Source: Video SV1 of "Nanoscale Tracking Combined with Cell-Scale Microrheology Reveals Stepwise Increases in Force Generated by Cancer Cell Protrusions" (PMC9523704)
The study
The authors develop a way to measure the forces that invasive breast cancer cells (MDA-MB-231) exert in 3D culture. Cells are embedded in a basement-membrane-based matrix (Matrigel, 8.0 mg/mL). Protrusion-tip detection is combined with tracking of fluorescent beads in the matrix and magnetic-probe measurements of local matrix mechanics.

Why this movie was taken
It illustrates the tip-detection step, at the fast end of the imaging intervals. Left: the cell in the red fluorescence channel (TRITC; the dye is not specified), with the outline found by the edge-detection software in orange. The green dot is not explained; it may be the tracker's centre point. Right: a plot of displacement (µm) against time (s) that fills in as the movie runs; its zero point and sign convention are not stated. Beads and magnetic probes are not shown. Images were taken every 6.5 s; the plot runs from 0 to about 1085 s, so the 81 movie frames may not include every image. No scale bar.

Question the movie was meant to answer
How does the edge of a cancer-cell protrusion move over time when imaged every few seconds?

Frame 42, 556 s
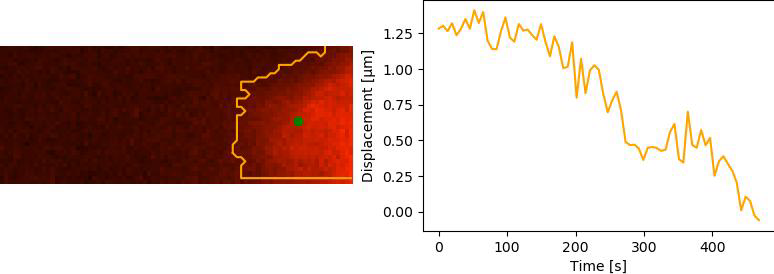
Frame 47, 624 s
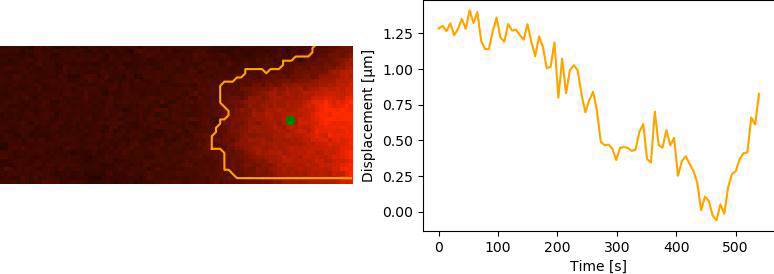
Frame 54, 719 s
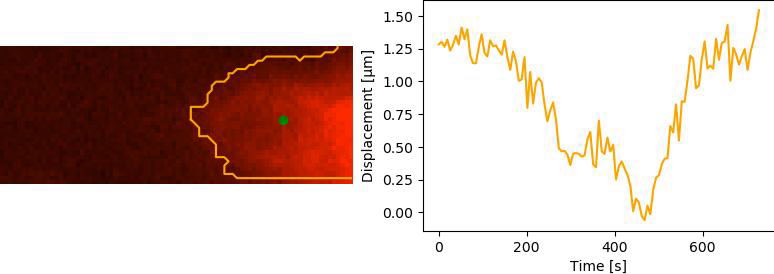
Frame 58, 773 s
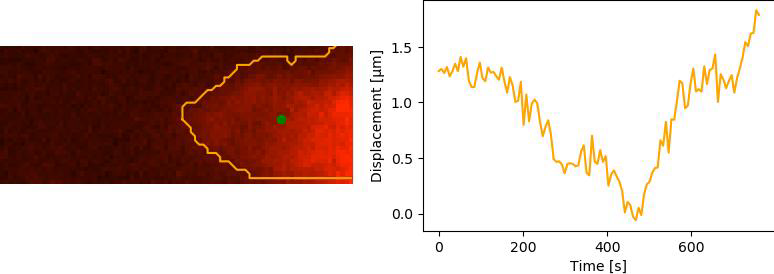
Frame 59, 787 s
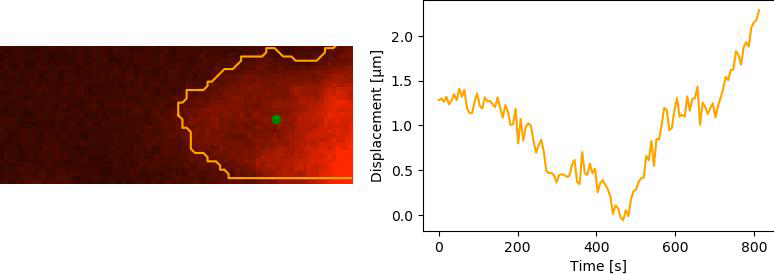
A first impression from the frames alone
The tip keeps advancing while the trace stalls, because the front changes shape. Seen: the trace stays between about 1.0 and 1.4 µm, yet the outline's apex moves roughly 1 µm or more into the Matrigel from frame 49 to 53, and farther by frame 54. The blunt front becomes a rounded cone as its corners draw in. Inference: material or area lost at the shoulders offsets the gain at the apex, so the outline's centre stands still. The stall noted earlier as a push-pull balance may instead be a change from broad pushing to focused pushing, just before the fast advance into new gel.

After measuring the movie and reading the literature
Plot follows the outline's centre, not the tip
In both movies of this paper (one cell each) the plotted displacement follows the centre of the cropped cell outline, so it moves less than the tip; the tip's apparent advance during a stall, seen in only four images, needs no loss at the shoulders to explain it.

The decisive test cannot be run. It needs the apex in every raw image of the stall, and the movie shows 4 of 21. Everything about the stall rests on one event in one cell.

What is seen: the apex does move into the gel, by 0.84 um from frame 49 to 53, and 3 of 3 independent contours agree in direction. The plateau is real (1.18 +/- 0.08 um, 572-702 s). But frame 49 lies before it and frame 54, at 728 s, after it. The four frames inside sit on a small rise of the trace, 1.16 to 1.37 um, and among these the contours disagree even on sign (-0.09 to +0.88 um).

The first reader was right that the trace behaves as the outline's centre. In 2 of 2 movies, one cell each, the filled outline's centroid follows the dot or trace (r = 0.999; r = 0.993). Pushing the whole edge forward by 10 px moves this centroid only 4.6-4.9 px in 11 of 11 tested frames, so the trace must understate the tip even without shape change. Across SV1 the apex moves 2.8 um per um of trace, and frames 49-53 do not exceed that relation (residuals -0.15 to +0.09 um, SD 0.57).

The proposed cancellation is not found in the stall: upper, middle and lower zones all add forward motion and area grows. Three things count against my reading. The local apex-to-trace slope is high, 3.98, rank 8 of 53. The outermost bands do fall back in some frames. And over the whole loop, frames 1-12 to 50-53, shoulder loss really does offset apex gain: centroid -0.07 um, apex +0.40 um, area -11.7 um2. The reader's mechanism thus describes the loop, not the stall.

The front becomes conical gradually, its lead over the lower shoulder growing from 0.9 through 1.9 to 7.6 um, mostly during fast advance. The red label is RFP-LifeAct, so F-actin could be checked: the apex-to-shoulder rim ratio falls, 1.50, 1.40, 1.06, giving no sign of apical gathering, within the limits of blur.

Untested: what causes the plateau, and whether the force values use this centroid. The paper reports steps and rests (Figures 4 and S6); I found no shape analysis. In the nearest other paper opened, the same cell line's protrusions usually widen before migration. What is left as new is a technical caution about two movies.

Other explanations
1) Shoulder loss offsets apex gain during the stall, a switch to focused pushing before fast advance. For: lower-shoulder offset 0.91 -> 1.91 um, outermost top and bottom bands behind, and this compensation seen over the whole loop. Against: within frames 48-53 all three zones and area advance; most cone growth comes after. Apical F-actin test: cells are RFP-LifeAct, so red reports F-actin; apex rim 56.7 (46-49), 58.4 (50-53), 47.5 (54-58); apex/shoulder ratio 1.50, 1.40, 1.06. No gathering at the apex before or during fast advance, which counts against it, although widefield blur and thickness limit this. About 0.1.
2) Threshold flicker and pixel size: can explain motion inside the stall (contours -0.09 to +0.88 um), not 49->54, where 3 of 3 contours advance. Likely contributes; about 0.5 for the within-stall part, not exclusive of the main explanation.
3) Focus shift: crop-edge brightness steady at 240-247 over 49-54; cannot be excluded in one plane. About 0.05.
4) Push-pull balance as cause of the plateau: no bead or myosin data in the movie; cannot tell.

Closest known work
Nearest: PMC9523704 (opened): same movie, stepwise extension with rests. Left as new: only that the plotted trace follows the outline centroid in SV1 and SV2, a technical caution.
Nearest biology: PMC6175826 (opened): MDA-MB-231 protrusions oscillate in length and typically lengthen and widen before migration, with protrusive and contractile deformation. Same cell line and retract-extend behaviour; differs in gel, hours not minutes, and widening rather than narrowing.
PMC10605924 (opened): long slender protrusions that extend and retract from spheroids; no shape switch in passages read.
PMC7985374 (opened): MDA-MB-231 morphodynamics in microchannels; no apex-shoulder measure in passages read.
PMC8786978, PMC2573959, PMC5923236 (not opened, abstracts only): invadopodia retraction-cycle model; local edge tracking; protrusion heterogeneity hidden by averages.

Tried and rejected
Even frame spacing: rejected. First trace extraction included the plot's box line; redone. +60 contour unstable after frame 58, not used there. Matched-interval pairs (trace gain 0.15-0.35 um: apex 0.85 +/- 0.62, n=42; flat: -0.11 +/- 0.46, n=40) overlap within one movie, so they are descriptive only. My earlier blanket statement that shoulder compensation is absent was too wide: it is absent in the stall but present over the whole loop. Apical F-actin gathering: tested, not found. SV1 and SV2 scales differ (0.105 and about 0.096 um/px), so only within-movie ratios are compared.

